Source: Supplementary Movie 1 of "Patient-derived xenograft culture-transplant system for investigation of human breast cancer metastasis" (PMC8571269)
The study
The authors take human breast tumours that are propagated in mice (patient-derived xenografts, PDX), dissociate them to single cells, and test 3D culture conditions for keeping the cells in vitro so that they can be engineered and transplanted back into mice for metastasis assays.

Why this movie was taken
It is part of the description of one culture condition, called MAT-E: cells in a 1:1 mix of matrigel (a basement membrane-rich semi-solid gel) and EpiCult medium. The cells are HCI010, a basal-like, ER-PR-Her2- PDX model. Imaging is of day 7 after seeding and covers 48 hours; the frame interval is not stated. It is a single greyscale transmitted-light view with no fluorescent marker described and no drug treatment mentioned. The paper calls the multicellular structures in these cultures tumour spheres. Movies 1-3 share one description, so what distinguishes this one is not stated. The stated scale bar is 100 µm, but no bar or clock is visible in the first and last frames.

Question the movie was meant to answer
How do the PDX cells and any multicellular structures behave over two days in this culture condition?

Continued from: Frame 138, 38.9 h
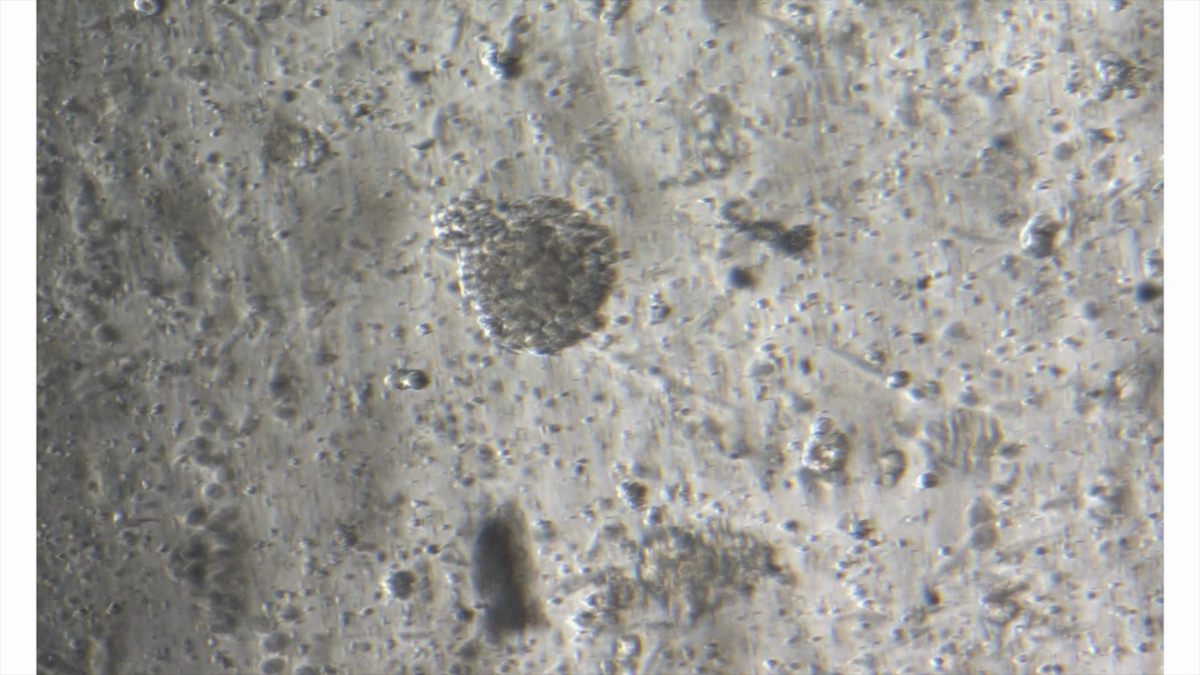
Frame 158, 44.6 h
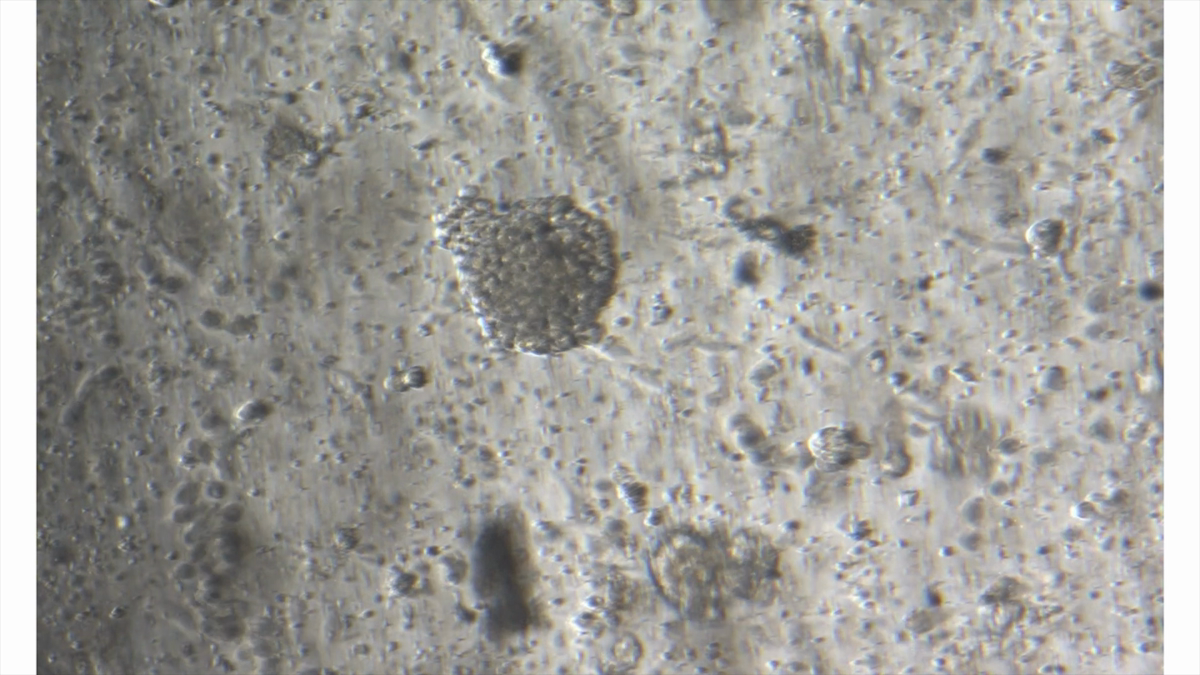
The larger sphere widens again, adding about a twentieth to its footprint as its rim opposite the side group moves outward past fixed particles, while its notch shallows. Continued division is the likeliest cause. Slender processes near its lower margin become more distinct.

The smaller sphere resolves into two joined parts. A curved rim sharpens on its left flank, clearest from about 41.5 h, around a rounded main mass, and the right flank becomes a separate rounded lobe beyond it. The outgrowth has therefore not been withdrawn; its cells probably tighten contacts among themselves and so round up as a second cluster. The rim could be the main mass's own edge coming into focus or one slender cell wrapping it. A slender cell touches the right lobe near 43 h, another possible recruit.

The compact unit, uneven until about 42 h, contracts into a rounded body, now about a third wider than at 12.5 h, so it has probably gained cells by division or joining. Beside it, a spread, wedge-shaped cell appears near 43 to 44 h and is faint by 44.6 h, while curved, slender forms gather between it and the striated body, probably crawling or probing cells. The lobed cell below the striated body becomes a small lumpy body that moves away, with no evidence of division.

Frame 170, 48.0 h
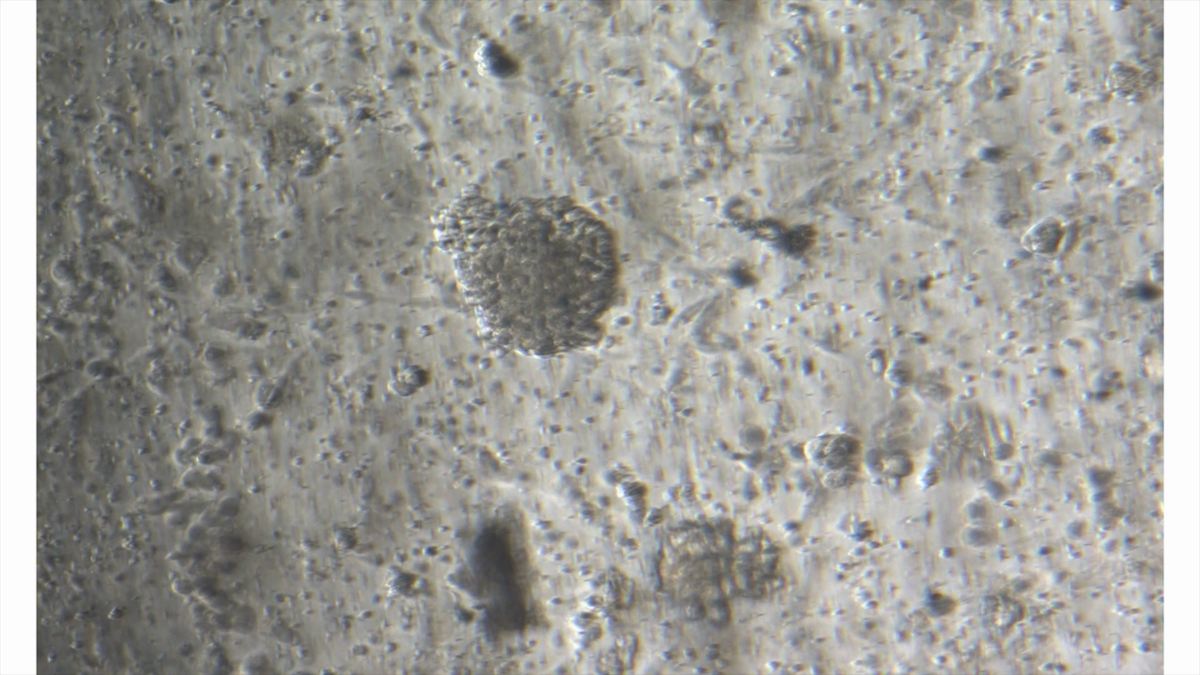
The larger sphere ends clearly bigger than it began: with its side group it covers about 40 to 50% more area than in the first sharp frames, or roughly a fifth more in diameter, while surrounding particles kept their places. Its centre has not become more transparent, so simple flattening is a poor explanation and division the likelier one, though no division can be resolved. In these last hours it changes little and keeps its side group; the slender processes near its lower margin are less distinct.

The smaller sphere loses its curved left rim by about 47 h and becomes blocky, with a larger and a smaller lobe. The smaller lobe is the flank that had gathered on its right side.

Beside the compact unit, the long-standing round cell is clear of the curved form that lay against it at 44.6 h. A broad process or cell then bridges it and the compact unit from about 45.7 to 46.6 h, but by 48.0 h that link has gone and a small lobe lies under the unit, so contact was brief. Between this unit and the larger sphere, slender forms bend into a hook, and long, thin processes become clearer beyond the larger sphere, fitting continued crawling by tumour or stromal cells.

Over 48 h, the two main spheres neither merge nor disperse, and no cells stream out into the gel.

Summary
The tumour cells grow as cohesive spheres while motile cells crawl around them. Cadherin contacts and actomyosin tension probably hold the spheres together, and adhesion to the gel supports crawling.

The larger sphere stays anchored, keeps its side group and enlarges. Its footprint rises by about 40 to 50% between the first sharp frames and 48.0 h, roughly a fifth in diameter. Growth is clearest from about 12 to 24 h, nearly stops until about 32 h, then resumes slowly. Nearby particles stay put and the sphere's centre does not become more transparent, so division is more likely than flattening.

The smaller sphere moves and changes shape. It takes in loose flank cells around 8 to 10 h and shifts by about half its width in the first 18 h. From about 25 h it gains material on its right flank, where a separate cell appears to dock near 31.5 h. That flank persists and is a second lobe at 48.0 h. The compact unit beside it ends about a third wider than at 12.5 h.

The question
The movie largely answers it: over two days these cells survive as cohesive, growing spheres, with no fusion between the two main spheres, no dispersal and no clear invasion. The fringe on the smaller sphere around 35.5 h shares its direction with streaks on other blurred clusters and is not good evidence of invasion. Similar behaviour fits other work: malignant breast cells in laminin-rich gel form continuously growing, disorganised structures (PMC5862525), and basement membrane extract is a non-invasive condition for mouse mammary tumour organoids, whereas collagen I drives invasion by basal-like cells (PMC11161601). The main clusters in the two companion movies of the same condition also enlarge.

The movie does not show how spheres first formed, because it starts at day 7. One unlabelled focal plane cannot measure division, viability or cell identity.

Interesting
First, spheres seem to grow in two ways: the larger by steady outward spread, the smaller partly by taking in neighbours. I am confident of the enlargement and moderately confident of the docking. Mixing nuclear-labelled cells of two colours would separate division from recruitment.

Second, a group of two to four cells near the larger sphere keeps turning its cells about one another for most of the movie without obvious enlargement. Whether such groups are dormant, short of neighbours or simply slow is unknown. A cell-cycle reporter, with an integrin- or cadherin-blocking antibody, would test what drives the turning and whether it precedes growth.

Third, the two spheres differ in mobility: the larger stays anchored while the smaller drifts by a good part of its own width, first one way and then, after 25 h, toward its growing flank. Local gel stiffness or pulling by the flank cells could explain this. Tracking beads in the gel around many spheres would show whether traction leads the movement.

